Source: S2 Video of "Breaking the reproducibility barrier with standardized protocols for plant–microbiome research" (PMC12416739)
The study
Five laboratories grow the model grass Brachypodium distachyon in sterile, transparent growth devices (EcoFAB 2.0) with a defined community of 16 or 17 bacterial isolates. The two communities differ by one isolate, Paraburkholderia sp. OAS925. The authors compare plant growth, root bacteria and exuded metabolites between laboratories.

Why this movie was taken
It is part of follow-up work on Paraburkholderia alone. The strain carries a plasmid for red fluorescent protein (RFP) and was added to 3-day-old seedlings in half-strength MS salts, at a starting OD600 of 0.01. The root is seen 3 days after inoculation on an inverted EVOS M5000 microscope. Red (TxRed channel) reports the RFP bacteria; uninoculated plants served as autofluorescence controls elsewhere. The movie first shows merged bright-field (grey) and TxRed, then TxRed footage only. Scale bar 75 µm, printed in the merged part. No clock is printed, and the frame interval and root region are not stated for this movie.

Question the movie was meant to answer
Where are the bacteria relative to the root 3 days after inoculation, and do they move or stay in place?

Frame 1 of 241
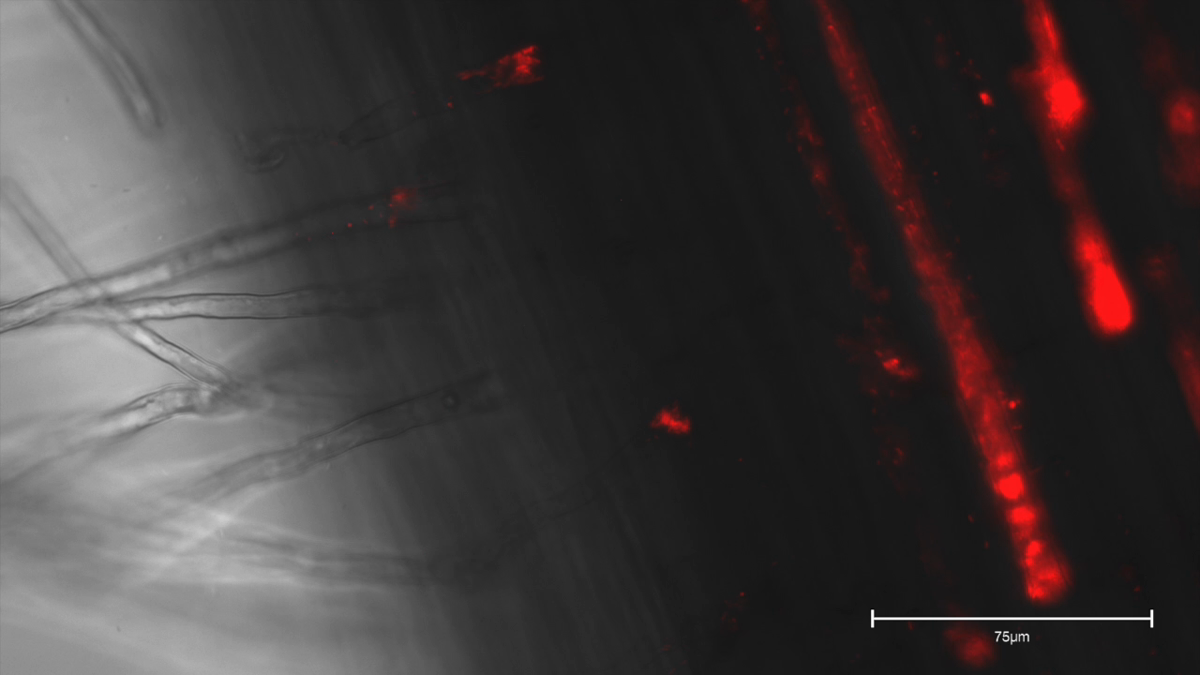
The system is a young Brachypodium root and the single bacterium offered to it, Paraburkholderia sp. OAS925, three days after inoculation. The root's epidermis is made of long cells in files, some of which send out hairs that absorb water and ions. Roots also release sugars, organic acids and amino acids, and in many plants bacteria swim toward these, attach and multiply into microcolonies. Paraburkholderia carries RFP on a plasmid, so signal marks cells that express it, and the movie asks where they sit and whether they still move.

Colonization is already established and very uneven. On the root body, the bacteria fill narrow tracts parallel to the root axis; the longest is about 12 µm wide, runs over 150 µm and ends bluntly. That size and shape suggest single epidermal cells, perhaps dead or damaged ones packed with bacteria, but grooves between cell files could look similar in this widefield view. Fine grains and short rods show within the tract, while its end and a neighbouring tract are too dense or out of focus to resolve. Smaller clusters dot the surface nearby, and the hairs are largely bare except for patches toward their bases. Some plant autofluorescence may contribute, and one frame cannot show motility.

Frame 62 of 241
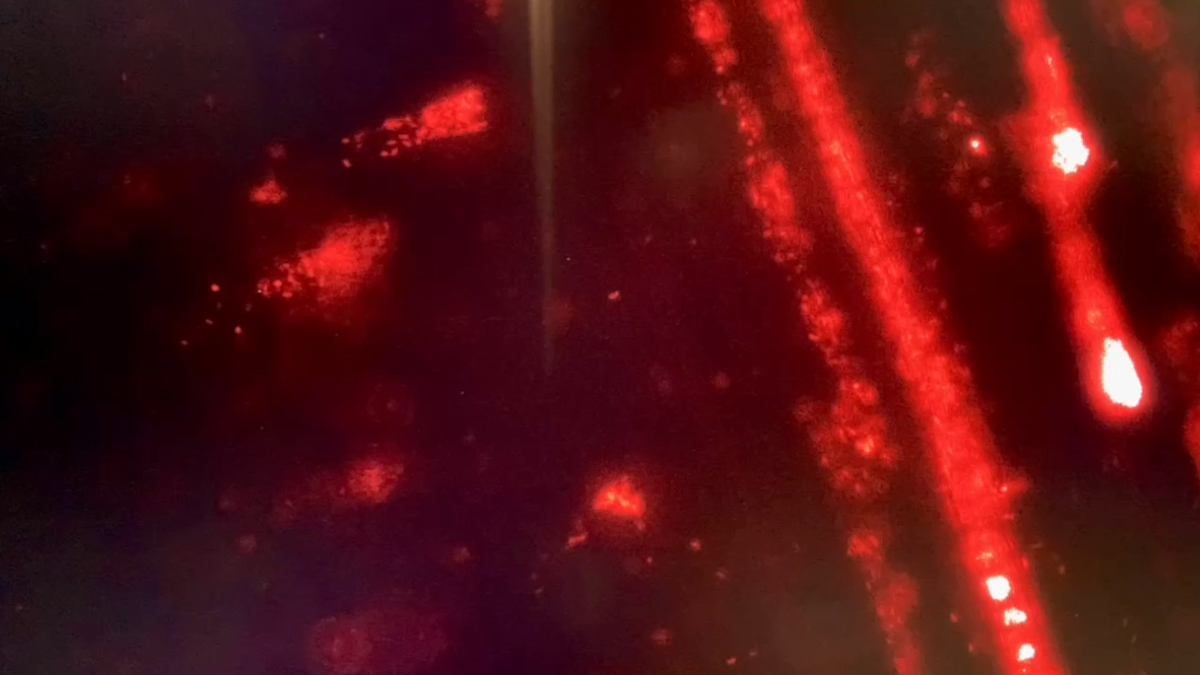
The bacteria occupy the same niches as before, but the TxRed-only view shows that they are more widespread than the merged view suggested. The plant and bacteria were identical throughout the merged part, probably because it is a still image, so that stillness says nothing about motility. The jump in signal comes with a change to brighter, slightly enlarged footage and cannot be read as growth.

My first note undercounted the bacteria on the hairs. The two known patches are now dense clusters near hair bases, thinning outward into separate spots the size of single cells or small groups, and fainter clusters match the bases of two more hairs. The outer hair shafts remain dark. Bacteria probably settle at the bases because exudates collect there or the junction shelters them, then spread along the hair, though detachment from the clusters could leave the same pattern.

On the root body, a patchy chain of bacteria runs beside the long packed tract. Whether any cells swim needs later frames.

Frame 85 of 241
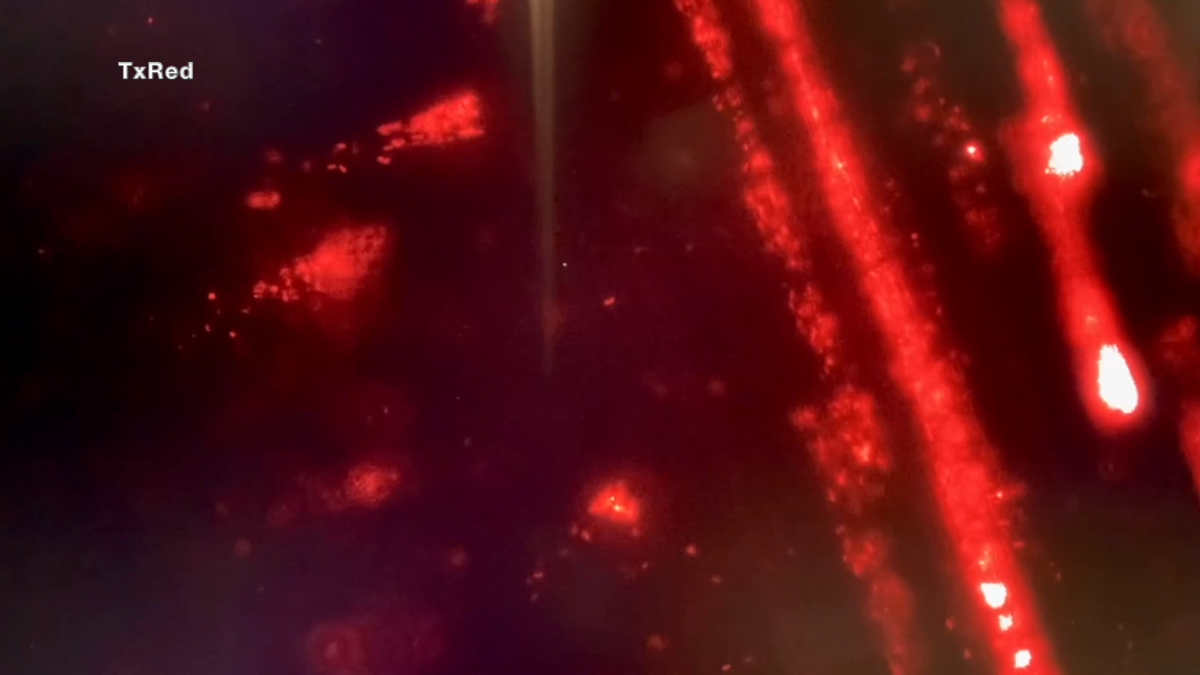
The colony mixes anchored bacteria with bacteria on the move. The packed tracts, the dense cores of the hair-base clusters and many single cells on the hairs hold their places apart from a slight shift of the whole field. This fits attachment to the root or confinement by its walls, probably in a matrix, although matrix is not labelled here.

The clearest movers lie along the hair whose base cluster sits nearest the tracts. One bright cell or small clump slides about 10 µm outward, keeping to the line of the hair, while another shifts about 5 µm back toward the core. In the chain beside the long tract, spots also travel along the root axis in both directions, although the lane itself stays put. Opposite moves side by side rule out one shared current. Bacteria are probably propelling themselves over the surface or in a thin film of liquid. If they lie inside a living plant cell, its cytoplasm could carry them instead, since organelles in Arabidopsis root hairs also run both ways and turn around (PMC3953408).

Inside the long tract, the grain pattern changes within a few frames while the edges stay fixed, so bacteria may be jostling there too, but no single grain can be followed far.

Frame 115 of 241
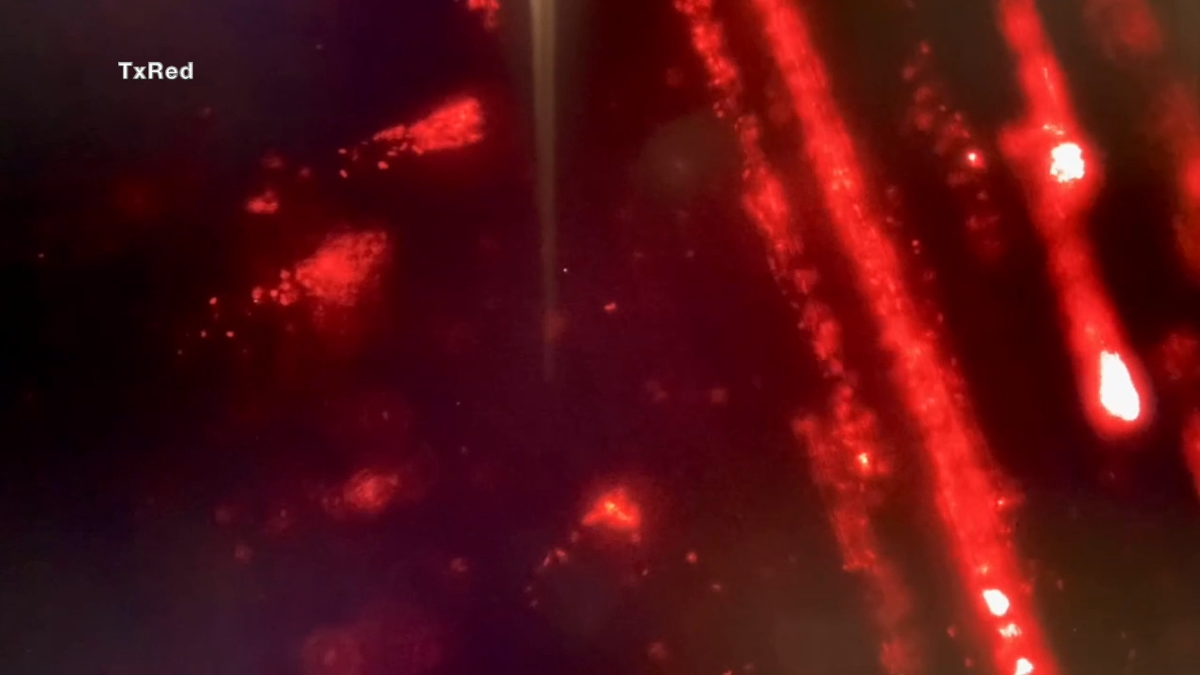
Bacteria keep shuttling around a settled framework. On the hair nearest the tracts, the cell or clump that had gone outward lingers, then turns and comes back about 7 µm toward the base cluster, while cells next to the core merge with its edge. The core keeps its outline. A reversal along the same line, with nearby cells standing still, fits self-propelled surface movement better than passive drift, although two-way streaming in a living hair could also turn cells around.

The chain beside the long tract is a busy lane more than a fixed deposit. Single spots slide along it in opposite directions, one of them about 18 µm toward the tract's blunt end, and the cell groups split and rejoin. By contrast, the two uppermost hair clusters and most of their outlying cells keep nearly the same spacing, so these are probably attached.

Inside the long tract, grains rearrange faster than the hair-attached cells do, which supports bacterial jostling or swimming in a fluid-filled space, although overlapping layers and video compression blur the detail. The brightest masses stay put, which argues against free circulation of everything in the tracts. A spot in the chain brightens in place, more likely because cells gather or turn there than from growth.

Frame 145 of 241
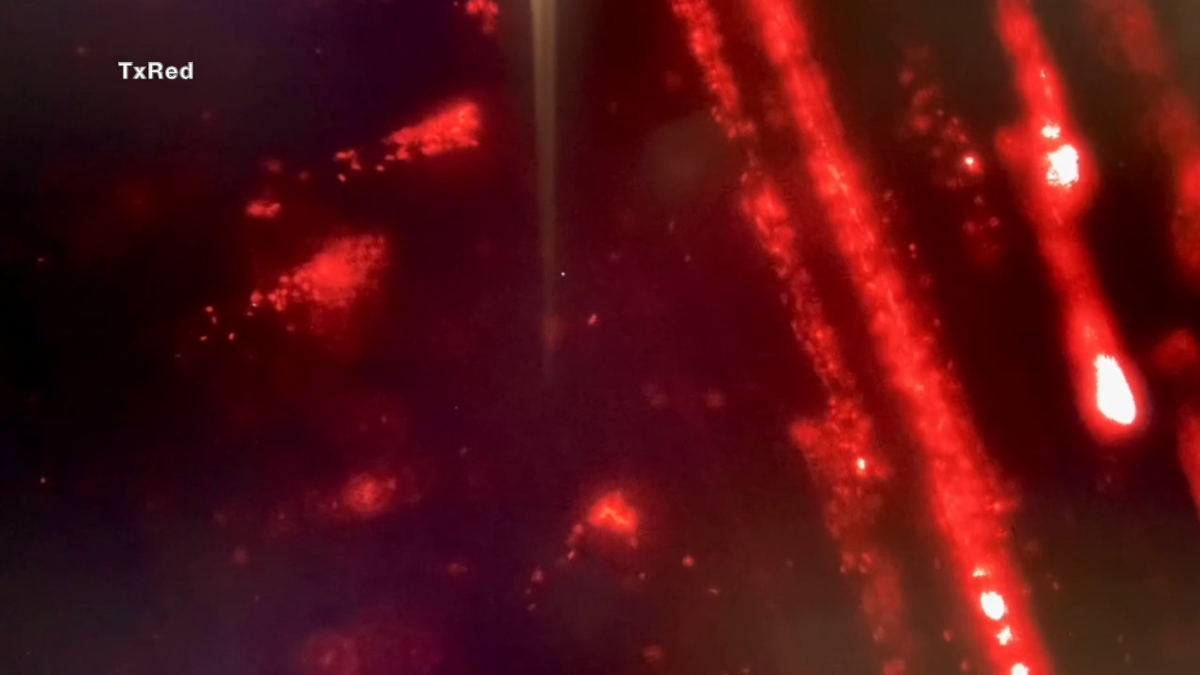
Individual bacteria now leave clusters, travel and turn back. On the hair nearest the tracts, one member of a bright pair moves roughly 10 µm outward, reverses, and returns about 15 µm until it is near the core again. On the uppermost hair, a faint cell leaves the margin of the packed base cluster and travels about 5 µm outward, ending beside the outermost cells. The cluster cores and most of their outlying cells hold still meanwhile.

Another cell or small clump, rod-like and isolated, starts to move after resting since the TxRed view began. It lies over the hair-free part of the root body, between the hair bases and the tracts. It creeps about 4 µm across the root toward the hair-bearing margin and changes its tilt, while neighbouring spots stay put. A start from rest fits self-propulsion better than a steady current, although a local pull or flow cannot be excluded.

In the chain, bacteria still pass one another in opposite directions, and one that had slid out from a cell group now slides back. In the shorter tract, grains just above the upper mass brighten late in the interval, while the mass at the blunt end keeps its shape. Bacteria probably moved or turned there, because the change is too local for a whole-field focus shift. Growth is not shown.

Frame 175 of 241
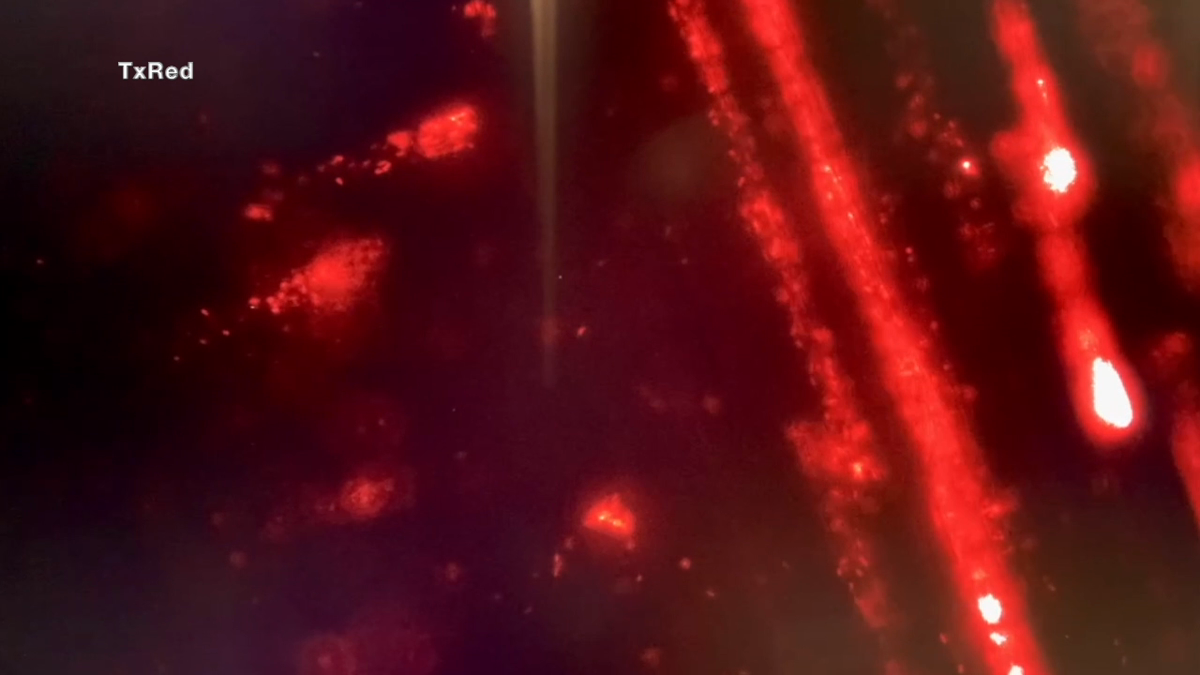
The lane beside the long tract shows most plainly how anchored and moving bacteria share one space. In its lower part a group of about four cells stays fixed, while a spot slides about 15 µm past cell groups toward the tract's blunt end and blurred masses shift below. Higher up, other spots run the opposite way. Twitching with pili or swimming in a liquid film could do this; in the related root pathogen Ralstonia, both kinds of movement are needed to colonize plants (PMC7056806). Streaming inside a living plant cell remains possible.

On the hair nearest the tracts, the returning cell reaches the core and another comes inward and stops partway. A third cell then moves out from the core to join it, so a pair forms again. The isolated cell over the root body pauses, then creeps on in its earlier direction, by nearly 3 µm in all. Stopping and restarting while its neighbours stay still weakens the case for a steady current.

In the shorter tract, the grains above the upper mass lose their brightness and the mass becomes rounder, and the bright spot in the chain dims. Their brightening was therefore reversible, which fits cells moving, turning or shifting in depth and argues against growth. No wholesale dispersal is visible.

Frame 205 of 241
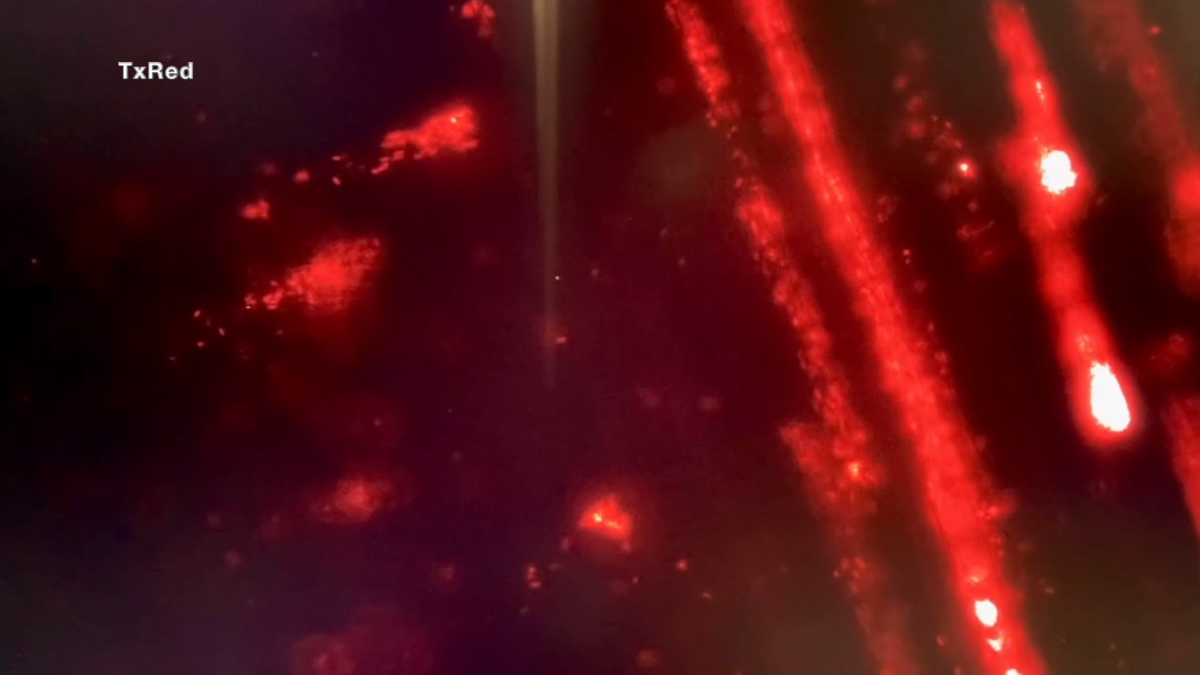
Bacteria continue to commute along the hair nearest the tracts. The pair formed beneath its base cluster travels outward together, by roughly 8 µm, with the two cells changing their spacing and tilt as they go, while the core and several dim cells beside their path stay put. Cells moving past fixed neighbours are unlikely to be carried by a current in the medium, so movement over the hair surface, or streaming within the hair, is more likely.

The isolated cell or clump over the root body creeps about another 4 µm toward the hair-bearing margin, reaches a faint spot that has not moved, and comes to rest just before the interval ends. It has moved and paused more than once without reversing. Slow self-propelled creeping therefore fits at least as well as drift, but without a frame interval its speed cannot settle this.

In the chain, spots still slide both ways past the fixed group of cells. In the long tract, one bright grain appears, shifts by no more than a couple of micrometres and then disappears, so not every grain there races about, and turning or a change of depth probably contributes. The two large bright masses in the shorter tract remain in place.

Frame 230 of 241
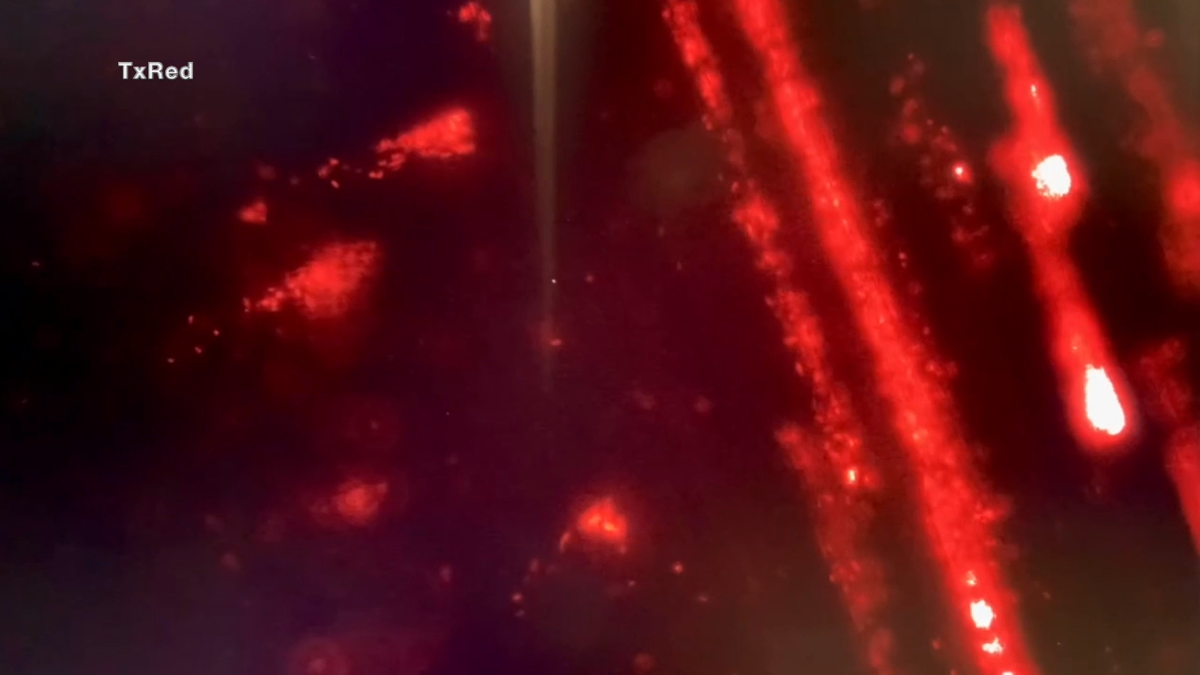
Bacteria still move along the hair and the lane, while the isolated cell over the root body now rests. It stays beside the faint spot it had reached, shifting only about as far as the whole field. It may have met a cell or surface feature there, but lasting attachment is not shown.

On the hair nearest the tracts, the outward-bound pair separates. One cell turns back toward the cluster while the other goes a few micrometres farther out, and late in the interval a new tongue of bacteria starts to emerge from the core's edge. Neighbouring cells choosing opposite directions cannot be following one current. The cluster therefore behaves like a station, with an anchored centre that cells leave and rejoin.

In the chain, one spot or small group slides roughly 10 µm away from the tract's blunt end, and others pass it the opposite way, so the gaps between cell groups shift. In the long tract, fine grains keep changing within fixed edges. The colony is being rearranged locally, without visible growth and without net dispersal.

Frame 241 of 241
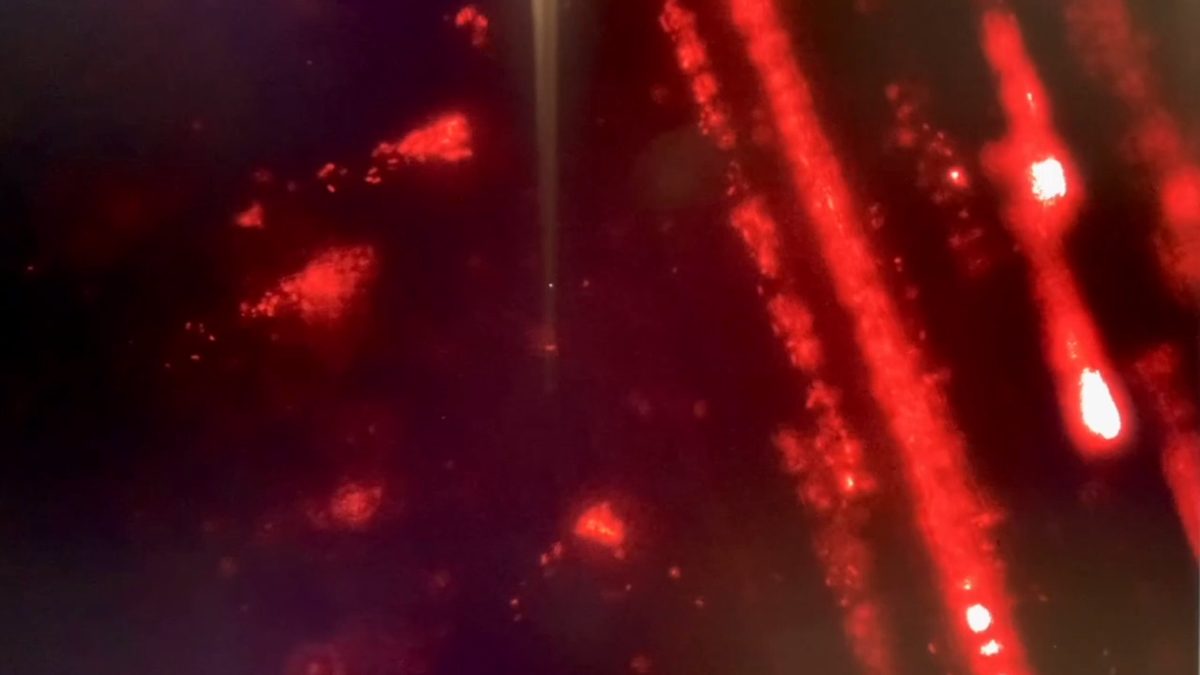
The lane beside the long tract regroups as the movie ends. Its cells gather into separate clusters with clear gaps, and one cluster opens into a ring over several frames, then into an arc. The tracts, hair cells and large bright masses keep about the same sharpness meanwhile, so a shift of focus does not explain it. Bacteria moving along and around the lane do, and growth would not reshuffle cells back and forth like this.

On the hair nearest the tracts, the tongue of bacteria pushes a few micrometres farther out from the core and separates into spots. The formerly moving cell over the root body stays put relative to its neighbours, and the upper hair clusters hold.

Overall, the bacteria are concentrated in tracts and a lane along the root and at hair bases. Most are probably attached or confined, but a minority travels along these same places, reversing and passing one another. Self-propelled movement is the likeliest cause. Whether it is swimming or surface motility, or whether streaming inside living plant cells carries some of them, cannot be told without a time scale or depth information.

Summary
A young Brachypodium root carries Paraburkholderia in a patchy pattern three days after inoculation. In other plants, root exudates attract and feed bacteria, which attach and build microcolonies; chemotaxis and growth are not seen here.

No clock or interval is given, so times are frame numbers. In the merged part (frames 1–61, probably a still), RFP bacteria fill narrow tracts along the root axis and cluster near hair bases. In the TxRed part (from frame 62), more bacteria appear, because the footage is brighter rather than because they grew. From frame 62 to the end, the tracts and the cores of the hair-base clusters keep their places, but a minority of cells moves. Along the hair nearest the tracts, cells leave the base cluster, travel 10–15 µm and turn back, repeatedly. In the chain beside the long tract, cells and small groups slide both ways past fixed ones. One isolated cell or clump over the root body rests until about frame 121, creeps roughly 11 µm toward the hair-bearing margin with a pause, and stops near frame 199. At the end (frames 230–241) the chain regroups into separate clusters, one briefly ring-shaped.

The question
The movie answers it in good part. Location is fairly clear: the bacteria concentrate in tracts and a lane along the root body and near hair bases, with few cells on the outer hairs. Whether the tracts and lane are cell interiors, surface grooves or spaces between cells is unresolved, and plant autofluorescence may contribute. Most bacteria stay in place, yet others clearly move, as reversals on the hair (frames 102–110 and 115–147) and opposite-going cells in the chain (throughout the TxRed part) show. One shared current cannot explain this. Active motility is therefore the likeliest reading, but its kind and speed are unknown, and streaming inside living plant cells could carry some bacteria both ways.

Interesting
First, the tracts have straight edges and blunt ends, and two contain very bright masses. Bacteria may have filled individual dead or damaged epidermal cells. Confidence is low to moderate. Confocal stacks with a wall stain, a viability dye and uninoculated roots would separate cell interiors from grooves and plant autofluorescence.

Second, bacteria form dense clusters near hair bases, thinning to single cells along the hairs. The base may leak nutrients, offer shelter or simply be older surface. The pattern is clear for the two uppermost hairs, while the cause is a guess. Time-lapse from inoculation, alongside hairless mutants and exudate sensors, could test it.

Third, the cluster nearest the tracts keeps its core while cells shuttle out and back along its hair, and the chain carries similar two-way traffic. Clusters may exchange members along the root surface as well as hold them. Confidence in the movement is high, in its cause moderate. Timed imaging with mutants lacking flagella or pili would separate swimming from twitching, and stopping plant streaming with an actin inhibitor would show whether the plant carries the cells.

